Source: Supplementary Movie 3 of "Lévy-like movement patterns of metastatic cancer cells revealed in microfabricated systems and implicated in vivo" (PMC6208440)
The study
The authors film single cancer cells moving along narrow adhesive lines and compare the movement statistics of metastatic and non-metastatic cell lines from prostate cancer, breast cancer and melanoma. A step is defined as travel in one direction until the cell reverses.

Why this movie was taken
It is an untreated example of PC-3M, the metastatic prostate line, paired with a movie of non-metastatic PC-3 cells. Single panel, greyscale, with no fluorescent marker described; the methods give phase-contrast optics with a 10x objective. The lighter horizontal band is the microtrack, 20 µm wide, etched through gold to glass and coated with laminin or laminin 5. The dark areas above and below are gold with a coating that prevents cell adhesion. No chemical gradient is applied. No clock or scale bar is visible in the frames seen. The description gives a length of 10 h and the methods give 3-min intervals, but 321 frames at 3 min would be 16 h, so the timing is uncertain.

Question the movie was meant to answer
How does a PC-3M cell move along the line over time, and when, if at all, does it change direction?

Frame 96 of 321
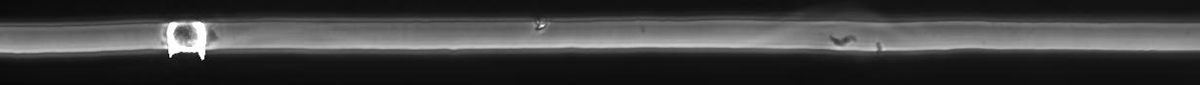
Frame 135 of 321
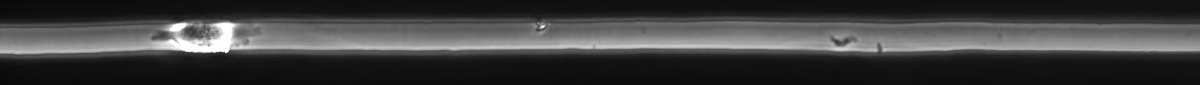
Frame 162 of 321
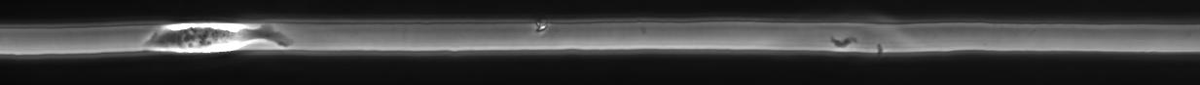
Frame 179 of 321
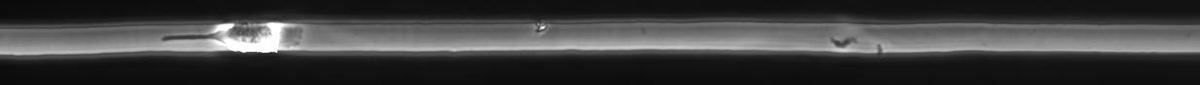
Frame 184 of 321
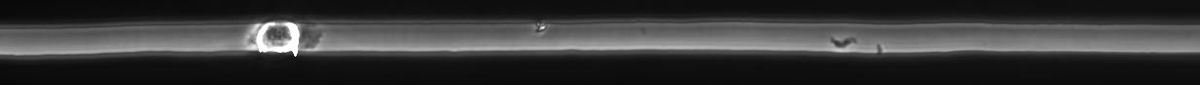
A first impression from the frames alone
Two separate bouts of reversals share a similar switching interval although their step sizes differ. Seen in frames, using the turns already logged: the first bout turns near frames 101, 105, 114, 121 and 125, and the second near 295, 298, 308, 314 and 319. Both give a mean of about 6 frames between turns (about 18 min if frames are 3 min apart). Steps are roughly 5-13 µm in the first bout and 6-30 µm in the second. Inference: the switch between ends may have a preferred internal time, such as front build-up and collapse or a Rho/Rac cycle, while traction sets step length. Long runs would then be periods when one end escapes the cycle, and the heavy tail of step lengths would come from mixing two states rather than one scale-free process. With four intervals per bout, and turn times that depend on the smallest shift accepted, the match could be chance.

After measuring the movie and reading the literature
Reversal timing not shared; one pulsing stretch found
A cancer cell that dithers twice on a narrow track does not show the same reversal interval both times, but around the first dither its movement pulses about every 17 minutes, a rhythm that began while it was still travelling and that is absent in the second.

This PC-3M cell glides left, dithers, spreads, runs far right, then dithers again. The reader proposed that both bouts share an interval of about six frames between turns, hence an internal clock.

The shared interval does not hold. The turns are real and debris on the track stays still. But the equality needs the counts to start at frames 101 and 295. With whole bouts, only 5 of 60 tracker and threshold settings agree. Intervals range from 3 to 10 frames, and small random samples match about this well roughly one time in six. The second bout has no six-frame period by any velocity test.

The first bout is different, and here the reader was onto something. Between frames 66 and 130 the cell's velocity rises and falls about every 5.6 frames, close to 17 minutes. None of 1,000 simulated walks with the same one-frame memory did so as strongly, and none of 400 did in a scan of the whole film. Both edges of the cell body move together, and neither stage nor illumination carries the pattern. The pulses start while the cell is still travelling left and continue when its net drift stops. I infer that they then appear as reversals. Six frames would be one full cycle, not the time between turns. Travel is therefore not simply escape from the cycle, as the reader suggested.

Several results count against even this narrower claim. I chose the window after seeing the data. The first bout alone reaches only p=0.08 in its spectrum, although its lag correlations are strong. Pulse spacing is uneven, interval-based tests saw nothing unusual, and four of four other movies, all of other lines, lack the rhythm. It is one stretch of one cell.

In the source paper, Fig. 1 and Supplementary Fig. 4 describe clusters of small steps; I found no rhythm mentioned. Supplementary Fig. 1 contains a matching trace that supports 3 min per frame and 16 h. By my by-eye reading, published PC-3M steps average about 21 minutes with a broad spread, so no population-wide clock is visible.

Oscillating protrusions in moving and spread cells on lanes are already reviewed for MDA-MB-231. What remains is a possible velocity-pulse example in PC-3M. The needed test, the same velocity analysis across the authors' 18 PC-3M cells, cannot be run here. Rho/Rac signalling, contraction and traction are untested.

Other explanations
1. Shared switching clock in both bouts (reader): about 3%. For: equal means in chosen windows. Against: bout 2 lacks the period; 5 of 60 settings match; two sets of four random intervals agree within half a frame 14-22% of the time.
2. No rhythm at all, only short-memory noise: about 25-30%. For: interval tests, bout 1 spectrum p=0.08, irregular gaps, post-hoc window. Against: 0/1,000 for frames 66-130 and 0/400 in the scan.
3. Tracking, stage or lamp artefact causing the rhythm: about 5%. Against: both halo edges move together, flat controls. For: the halo is saturated and could follow internal shape pulses; the nucleus could not be tracked independently (117 of 321 frames).
4. Two-state mixture producing the heavy tail: about 20% as a PC-3M description. For: run-plus-dither appearance; published in other lines. Against: by-eye counts from Supplementary Fig. 5b need no second exponential (AIC 2347.8 against 2344.0); pulsing continues during a directed glide, so travel is not simply escape from the cycle; the authors could not fit mixtures.
5. Slow two-ended oscillation as in Movie 4: about 5% for this cell; interval twice as long. Movie 4's own peak is p=0.07 against a bounded null, 0.0007 against a free walk.

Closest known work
Nearest opened: PMC11062138 (passages). This review of 1D lanes describes moving and spread cells whose protrusions oscillate (MDA-MB-231), on a faster scale than reversals. Same: short-scale oscillation in moving and non-moving cells on lanes. Different: there oscillations are independent of direction changes; here body velocity pulses and becomes small reversals. Left as new: one stretch in one PC-3M cell.
PMC6208440 (source, opened): same cell type and step definition; no rhythm.
PMC5436877 (opened, passages): Rac/Rho/matrix model of persistent, random and oscillatory melanoma cells; same proposed mechanism, not tested here.
PMC4886529 (opened, passages): run and rest states with exponential lifetimes of hours in MDA-MB-436.
PMC2835765 (opened, passages): two exponential flight types in MCF-10A in 2D.
PMC7380942, PMC10014943 (search openings only): Rho/Rac oscillation experiments and models. No search was made specifically for 17-min velocity pulses.

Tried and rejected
Stage drift: rejected. Frame 211/212 brightness and 0.75 px vertical jump: outside both bouts. First tracker jumped at frames 289 and 316 where the halo splits; replaced. Threshold 180 picked up bright background; not used for intervals. Debris registration is invalid when the cell covers it (frames about 210-286). Nucleus tracking failed in most frames. My first report called neither bout rhythmic beyond a weak lag-6 peak; the velocity tests in checks overturned that for bout 1.
Supplementary Fig. 5b read by eye: exponent 2.21 against the published 2.22, mean step 20.9 min, excess CV 1.12. A continuous likelihood favours the paper's truncated power law (AIC 3245.5 against 3266.7); 3-min binning favours an exponential by 47. A lead needing raw data, not a refutation.
Movie 4's first 15 frames were mistracked and excluded from its spectrum.

